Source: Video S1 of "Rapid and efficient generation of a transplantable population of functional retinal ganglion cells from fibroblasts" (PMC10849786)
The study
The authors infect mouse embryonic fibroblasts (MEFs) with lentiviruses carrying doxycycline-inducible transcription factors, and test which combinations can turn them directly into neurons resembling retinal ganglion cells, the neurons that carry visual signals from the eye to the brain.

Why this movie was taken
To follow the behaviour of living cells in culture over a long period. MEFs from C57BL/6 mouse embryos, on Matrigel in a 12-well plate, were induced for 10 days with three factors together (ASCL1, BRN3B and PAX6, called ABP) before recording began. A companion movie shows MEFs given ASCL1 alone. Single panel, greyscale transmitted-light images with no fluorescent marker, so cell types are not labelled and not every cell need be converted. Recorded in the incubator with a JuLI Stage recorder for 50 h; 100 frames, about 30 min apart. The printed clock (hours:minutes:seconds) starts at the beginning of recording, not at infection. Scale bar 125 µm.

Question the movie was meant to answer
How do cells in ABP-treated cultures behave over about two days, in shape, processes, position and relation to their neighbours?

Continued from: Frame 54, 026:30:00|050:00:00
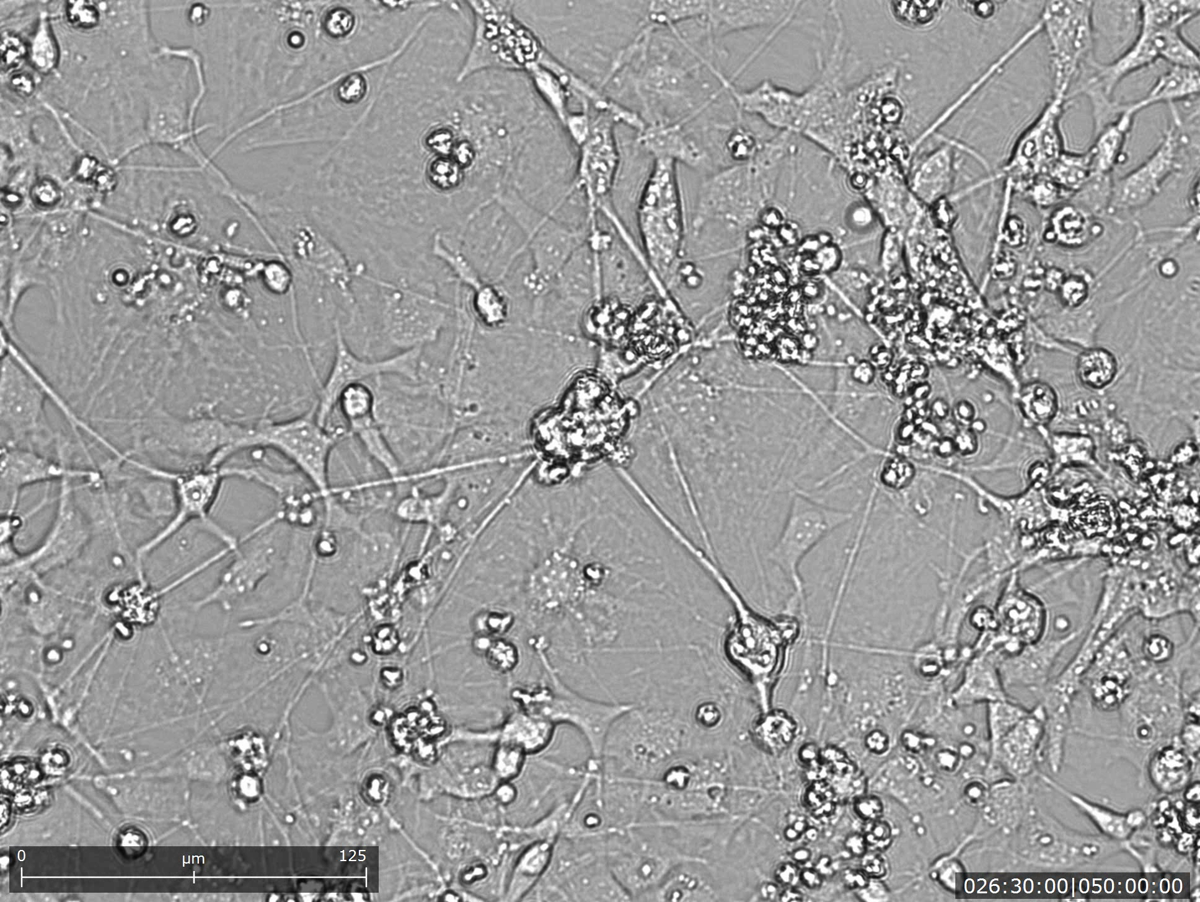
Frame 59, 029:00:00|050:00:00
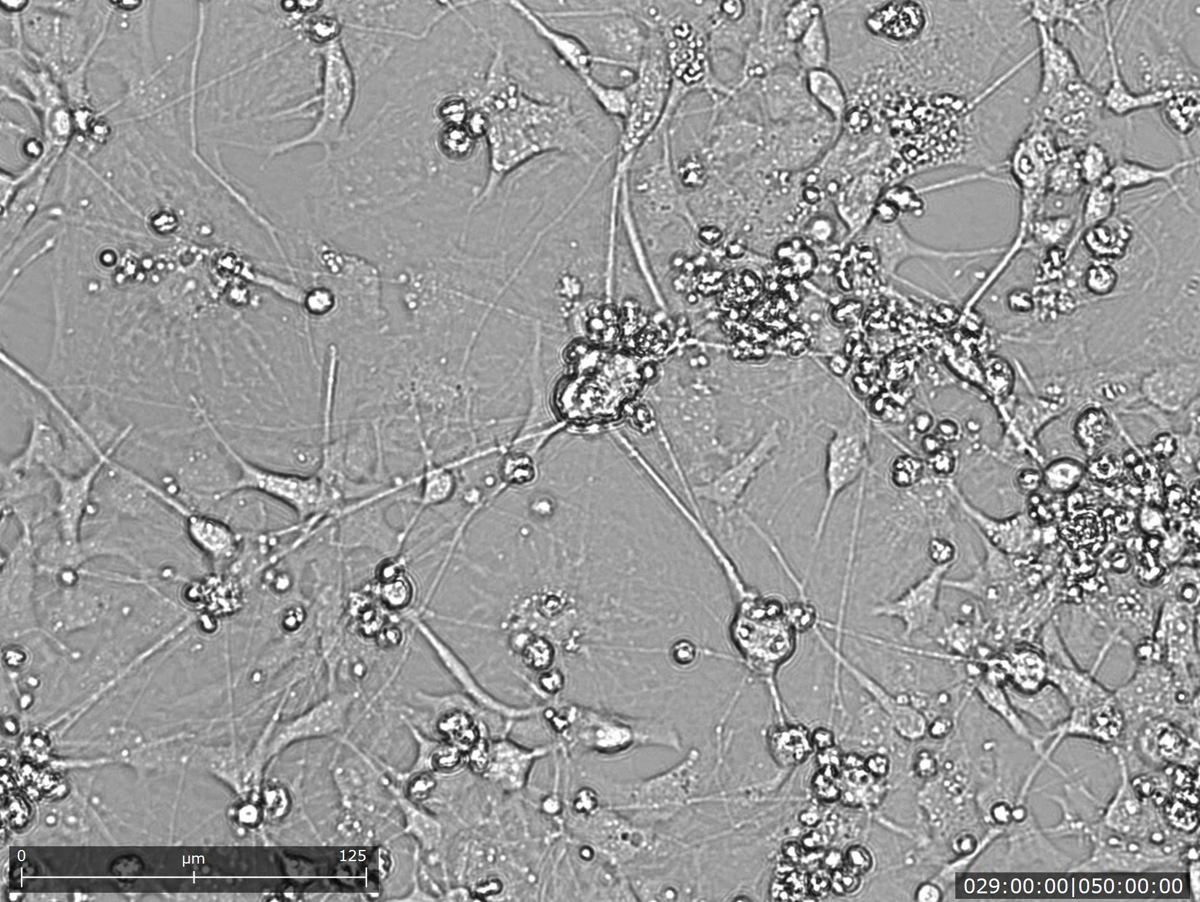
The central mass closes its short stalk and comes to rest against the fork's granular cluster, so the tethered unit now pulls directly on the cells above. It moves about 15 µm, mostly by 28:00, then holds still. A cell body lodged just above the cluster at 27:30 is gone by 28:00, leaving two bare, straight strands that meet at a spindle cell, as expected of processes under tension.

The right cable lengthens again, by roughly 10 µm, and a side strand now joins it partway along, probably by zippering. The ball changes shape around 27:30 and rounds up again, while the bridge to its companion lengthens and thins, supporting opposing pulls.

At the left, the multipolar cell loses its side arms and becomes an oval body about 20 µm farther along its main process. This looks like soma translocation. Another cell leaves the left cable downward and stops at a debris clump, still holding a long process. Upper right, a granule-filled cell appears spread beyond the clump by 29:00; it may carry engulfed debris.

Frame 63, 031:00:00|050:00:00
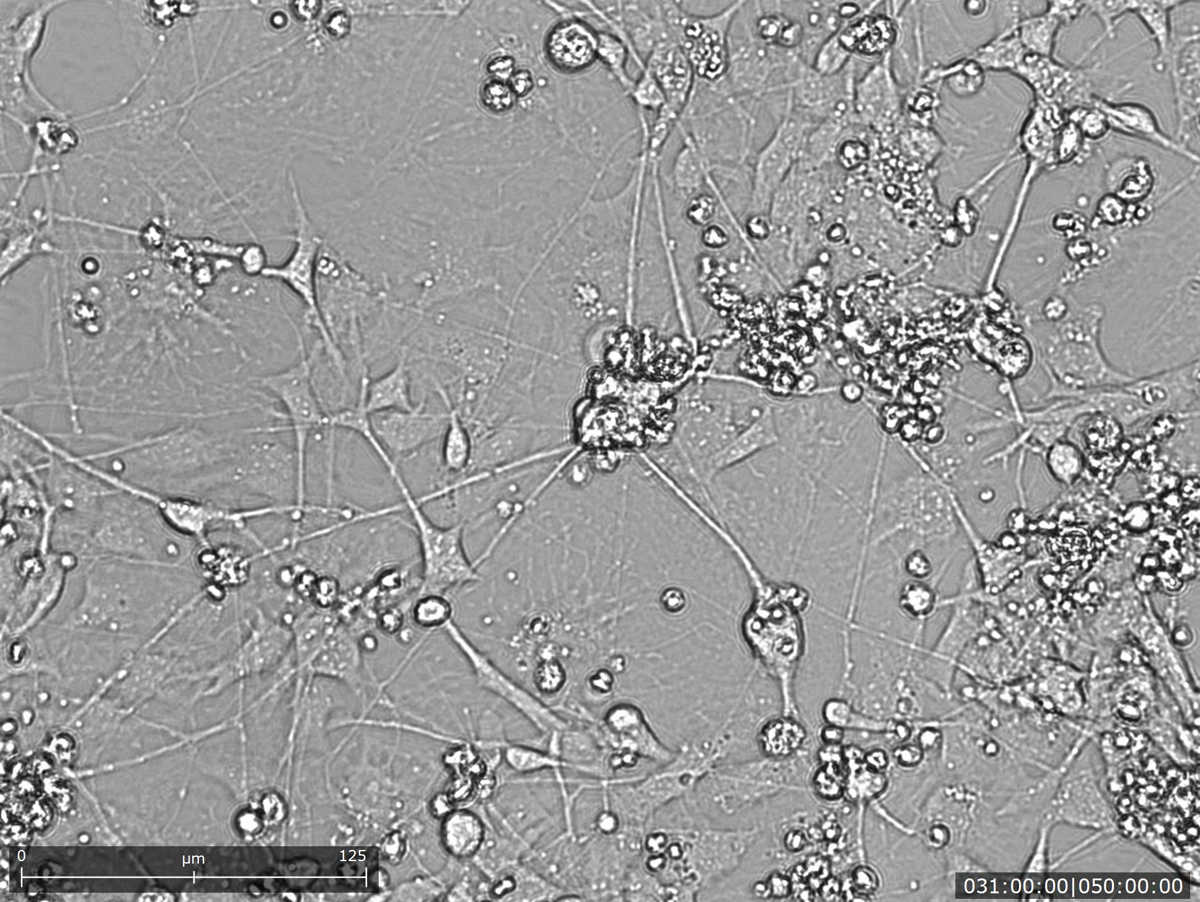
The central mass is now drawn toward the right-hand ball, and the pull on their shared cable eases. The mass and its fork cluster shift together by about 10 µm to the right and downward, while the paired strands above lengthen and stay straight. The ball moves less, so the right cable shortens by about 10 µm and bows; it has probably lost some tension. The ball becomes pear-shaped along its cable axis, as expected of a soft body carrying opposing pulls. At upper right, loose cells contract into one compact group on a longer, straight cable.

Beside the granular clump, a flat cell becomes triangular as a straight process appears by 30:00. Four spheres near its far end then join the upper debris clump by 31:00, supporting passive towing.

Single cells remain fast. At upper left, a fan-edged cell apparently becomes a spindle and travels about 60 µm, ending as a branched cell against a rounded one that had already drawn back about 25 µm toward its debris trail. Below the left cable, the cell with the long process leaves its debris clump, and a multipolar cell now meets it.

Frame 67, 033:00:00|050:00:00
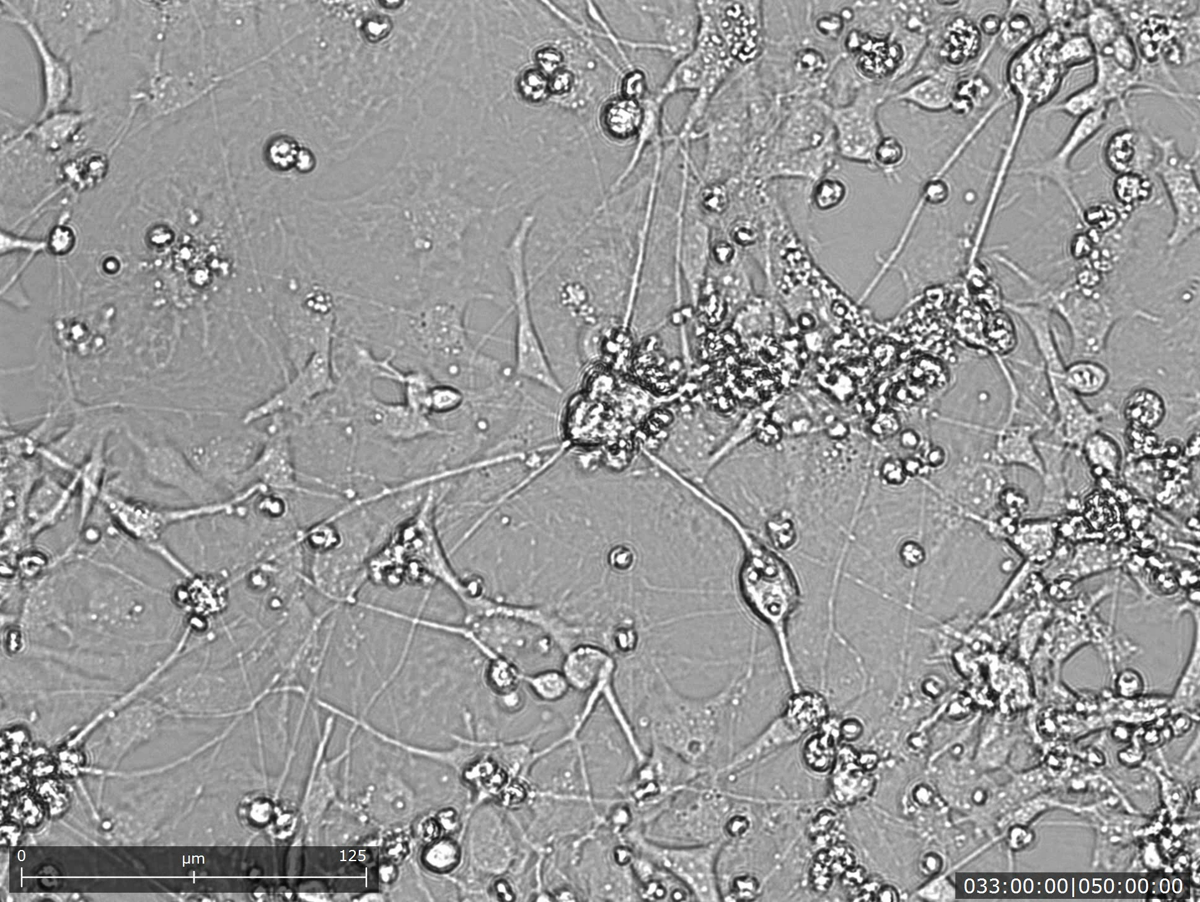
The right-hand ball is moving back toward the central mass, probably by body translocation along its own cable. It becomes lemon-shaped and advances about 10–15 µm, mostly by 32:00. The cable shortens while the bridge behind lengthens and stays straight; its round companion follows only after 32:00. A pull passed along the bridge would explain that delay, although the companion could crawl by itself.

At lower right, spread cells draw together into a dense clump, leaving an arc-edged gap by 33:00, as expected when contraction overcomes Matrigel adhesion. The triangular cell's straight process no longer reaches the debris clump by 31:30, so that link was brief. The clump itself is reshaped into a band continuous with the central mass.

Links can also separate: the paired strands above no longer meet at one point. At upper left, the branched cell withdraws its arms and ends as a few refractile spheres, favouring detachment or death, though division is not excluded.

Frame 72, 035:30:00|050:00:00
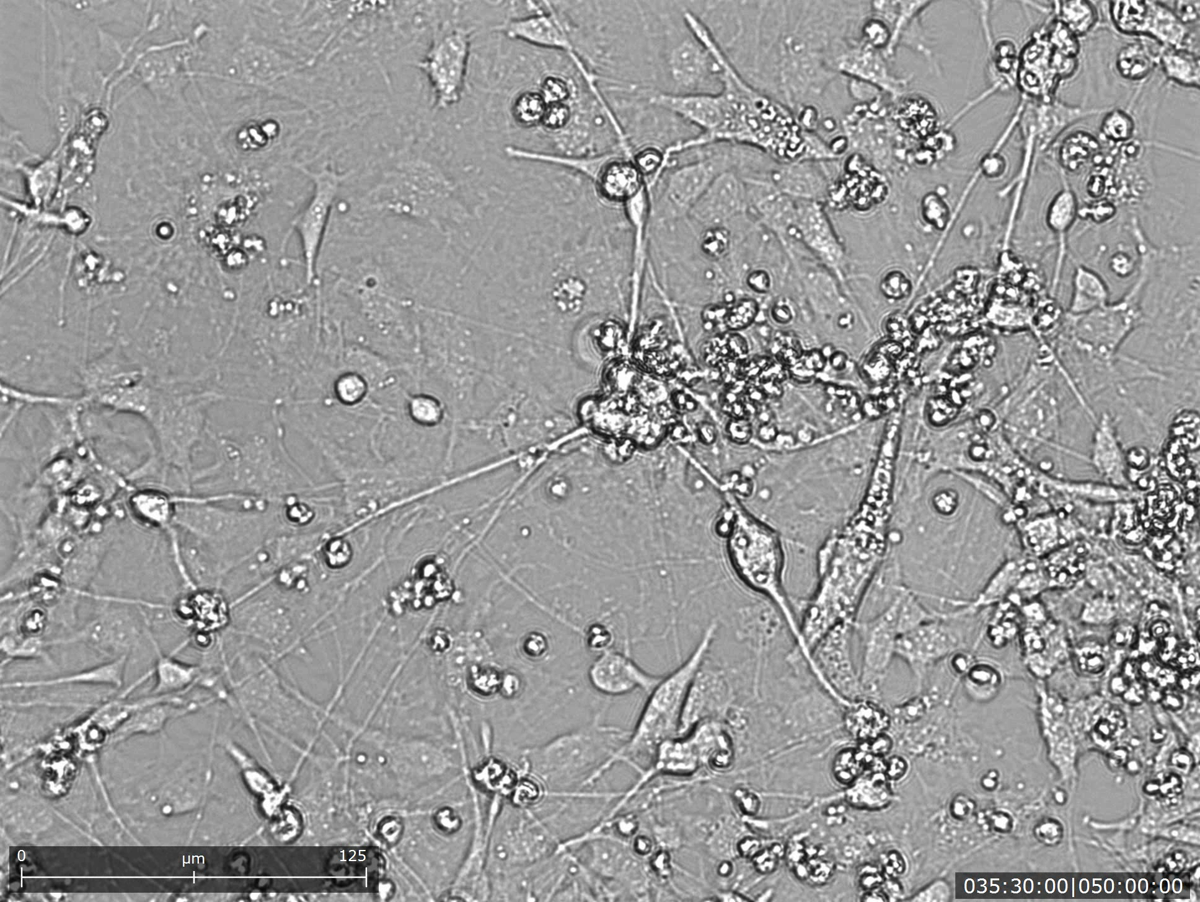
A large, granule-laden cell now emerges from the debris clump, the strongest sign so far that live cells take up dead ones. Granules spread below the clump at 34:30–35:00 across a thin, flat cell. By 35:30 that cell is a spindle about 90 µm long, its tail still at the clump and the granules lined up inside its outline. Engulfment is likely, though some fragments may lie on top. Below the left cable, a motile cell instead leaves its debris behind.

The right-hand ball advances another 10–15 µm along its cable, mostly after 34:00, and the cable shortens. Its companion moves about 20 µm the other way, stretching the bridge, so my idea that the ball pulls it along does not hold here.

Above, the round cell draws about 20 µm nearer the central mass, and one paired strand now appears to join the other, probably by zippering. At the left, the multipolar cell contracts into a compact teardrop. Nearby, two bodies round up by 34:30; two cells were already there, so division is not needed.

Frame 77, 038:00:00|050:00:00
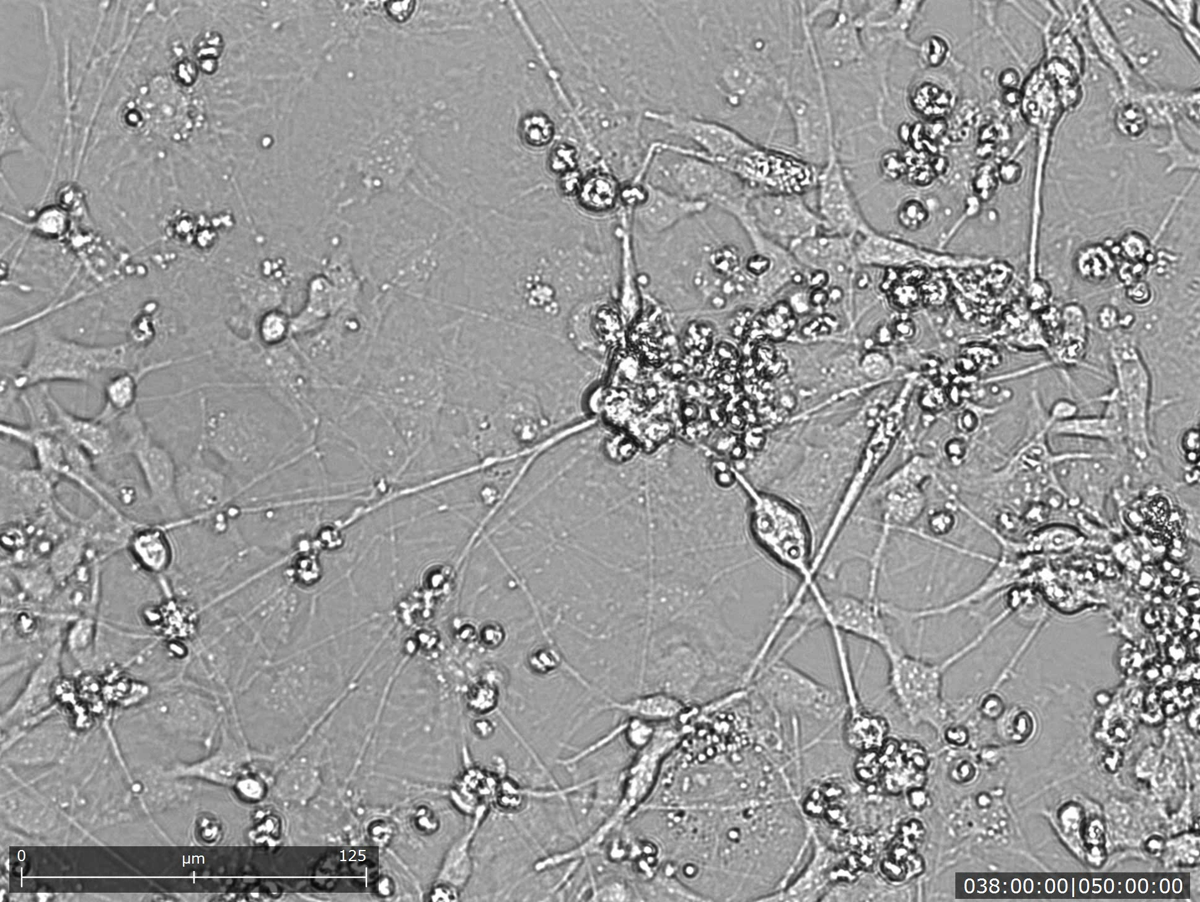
Cell bodies now slide along the taut strands toward the groups they connect. A small spindle-shaped soma leaves the round cell above the central mass and travels about 25 µm down their shared strand, ending just above the mass by 37:30. At upper right, two oval bodies join the debris-laden group by about 37:00. Nuclear translocation inside a process or crawling along a neighbour's would both fit.

The granule-laden cell spreads beneath the right cable, and its granules end about 60 µm farther on, among the spindle cells below. A straight strand still runs back to the clump, with a second granular swelling by 38:00, so two cells may be involved.

The right-hand ball reverses after 36:30, shifting about 15 µm sideways toward this strand. Its bridge bends where they cross, suggesting adhesion and a lateral pull. The debris band I called continuous separates by 37:30, as spheres pack against the central mass and a straight process is exposed. Moving cells and neurites probably sort this debris passively.

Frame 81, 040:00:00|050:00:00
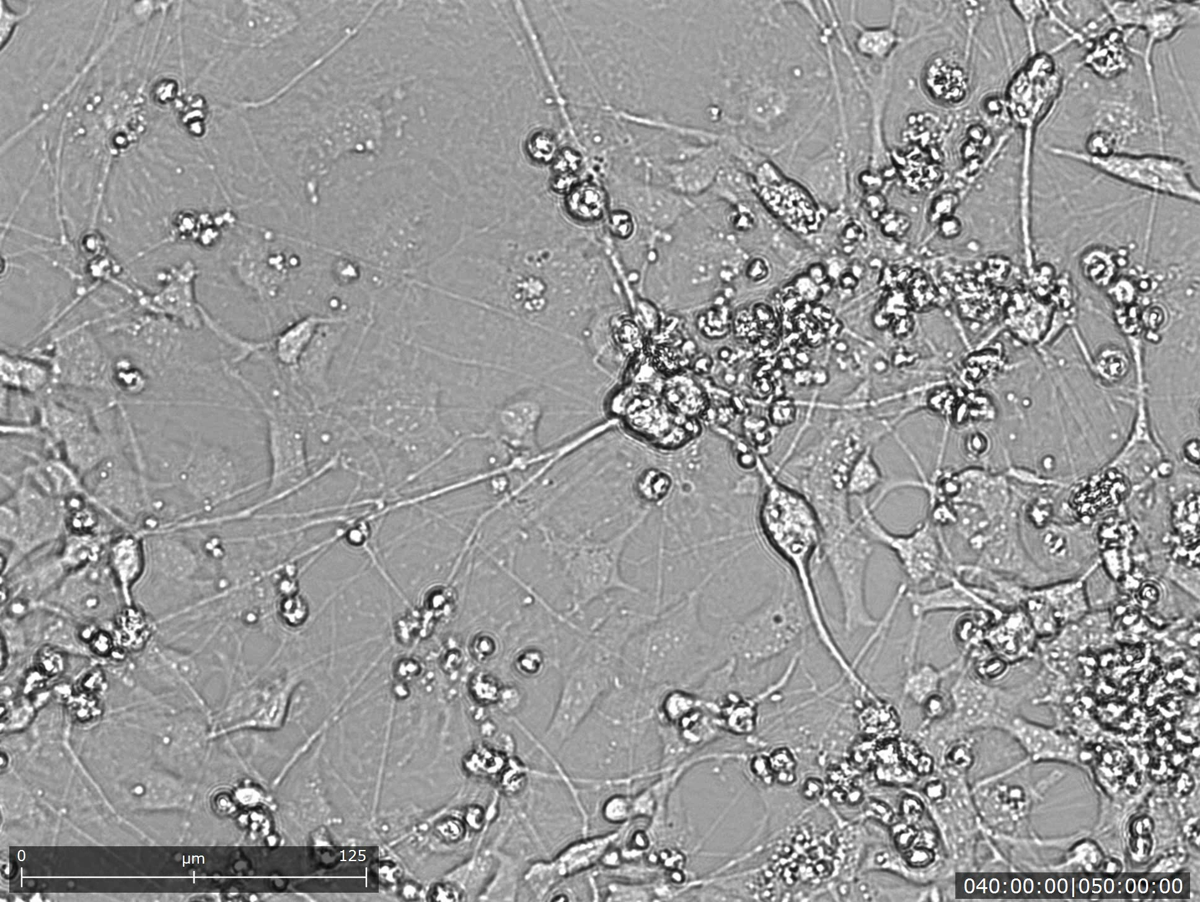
The network loses a temporary side attachment and its remaining tethers readjust. The granule-laden strand still crosses the ball's bridge at 38:30 but is gone by 39:00. The bridge's bend goes too and it runs straight, supporting a lateral pull at the crossing. It then bows gently by 40:00, so tension has probably fallen. The granular cell may have retracted or crawled off; its fate is not resolved.

The small spindle soma reaches the top of the central mass, and the strand above it straightens as its kinked side branch lets go. The mass shifts about 10 µm toward the ball, while the debris packed against it loosens and spreads away. Large, rounded cells with distinct outlines are now visible in the mass, so those outlines may have been hidden by debris rather than lost by compaction.

At right, the many-armed group moves about 30 µm down-left, mostly after 38:30, as its arms rearrange. Flat cells there frame arc-edged gaps, consistent with contraction between adhesions.

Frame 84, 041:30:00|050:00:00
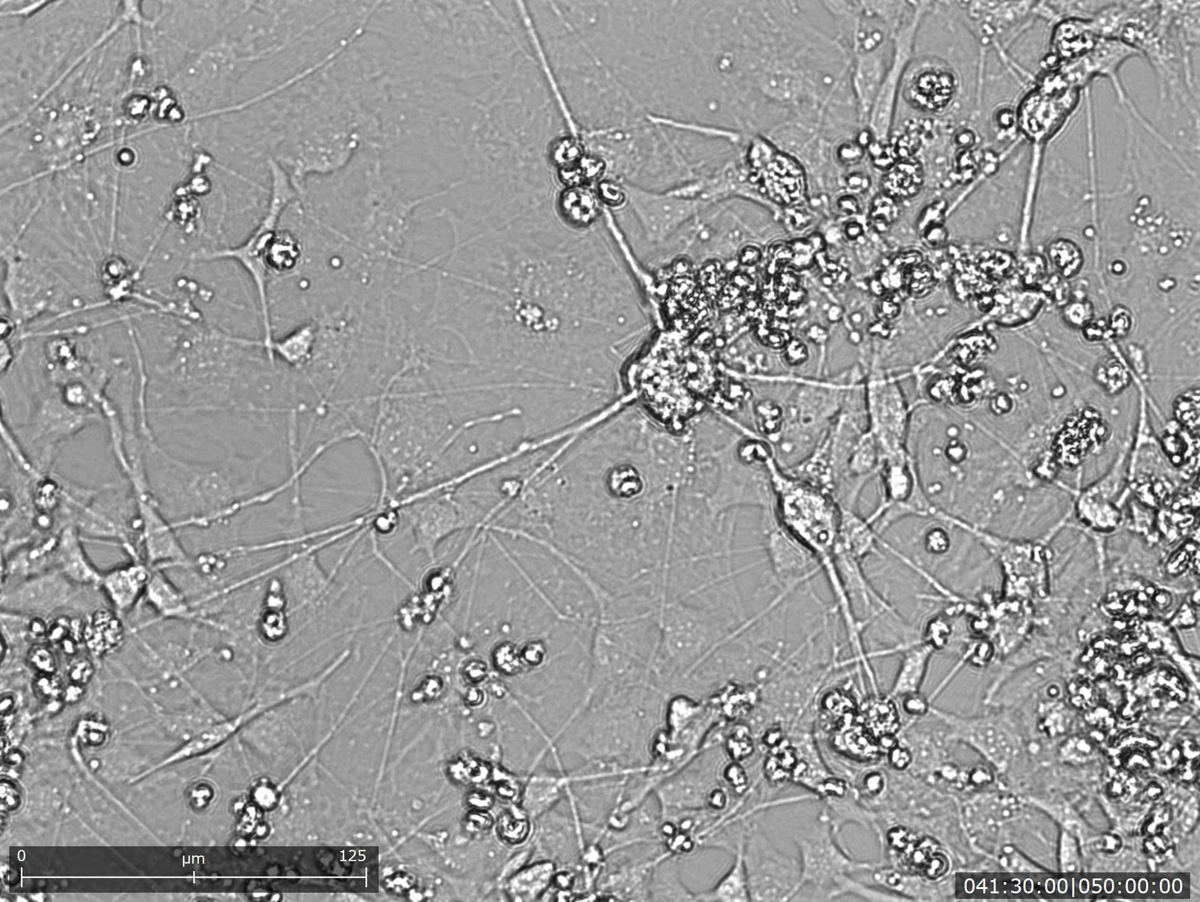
The central mass compacts again, and several of its links become taut. It moves about 10 µm toward the upper right, carrying the ball the same way; debris nearby shifts in other directions, so stage drift cannot explain this. The ball's bowed bridge is straight by 41:00 without lengthening, consistent with slack being taken up by renewed tension.

The rounded cells outlined in the mass at 40:00 blend into one granular body by 41:00–41:30, while debris packs beside it rather than over it. Debris alone therefore does not explain the earlier loss of outlines; tighter cell-cell contact probably contributes, though focus may too. To the right, a process emerges clearly and appears to continue to the debris-laden cell.

Single cells reshape quickly. At upper left, a spindle arrives by 40:30 and becomes three-armed by 41:30, one arm reaching a smaller teardrop-shaped cell. At lower left, a flat cell becomes a spindle about 85 µm long. Above the left cable, a small soma seen at 40:30 is gone by 41:00; its fate is unresolved.

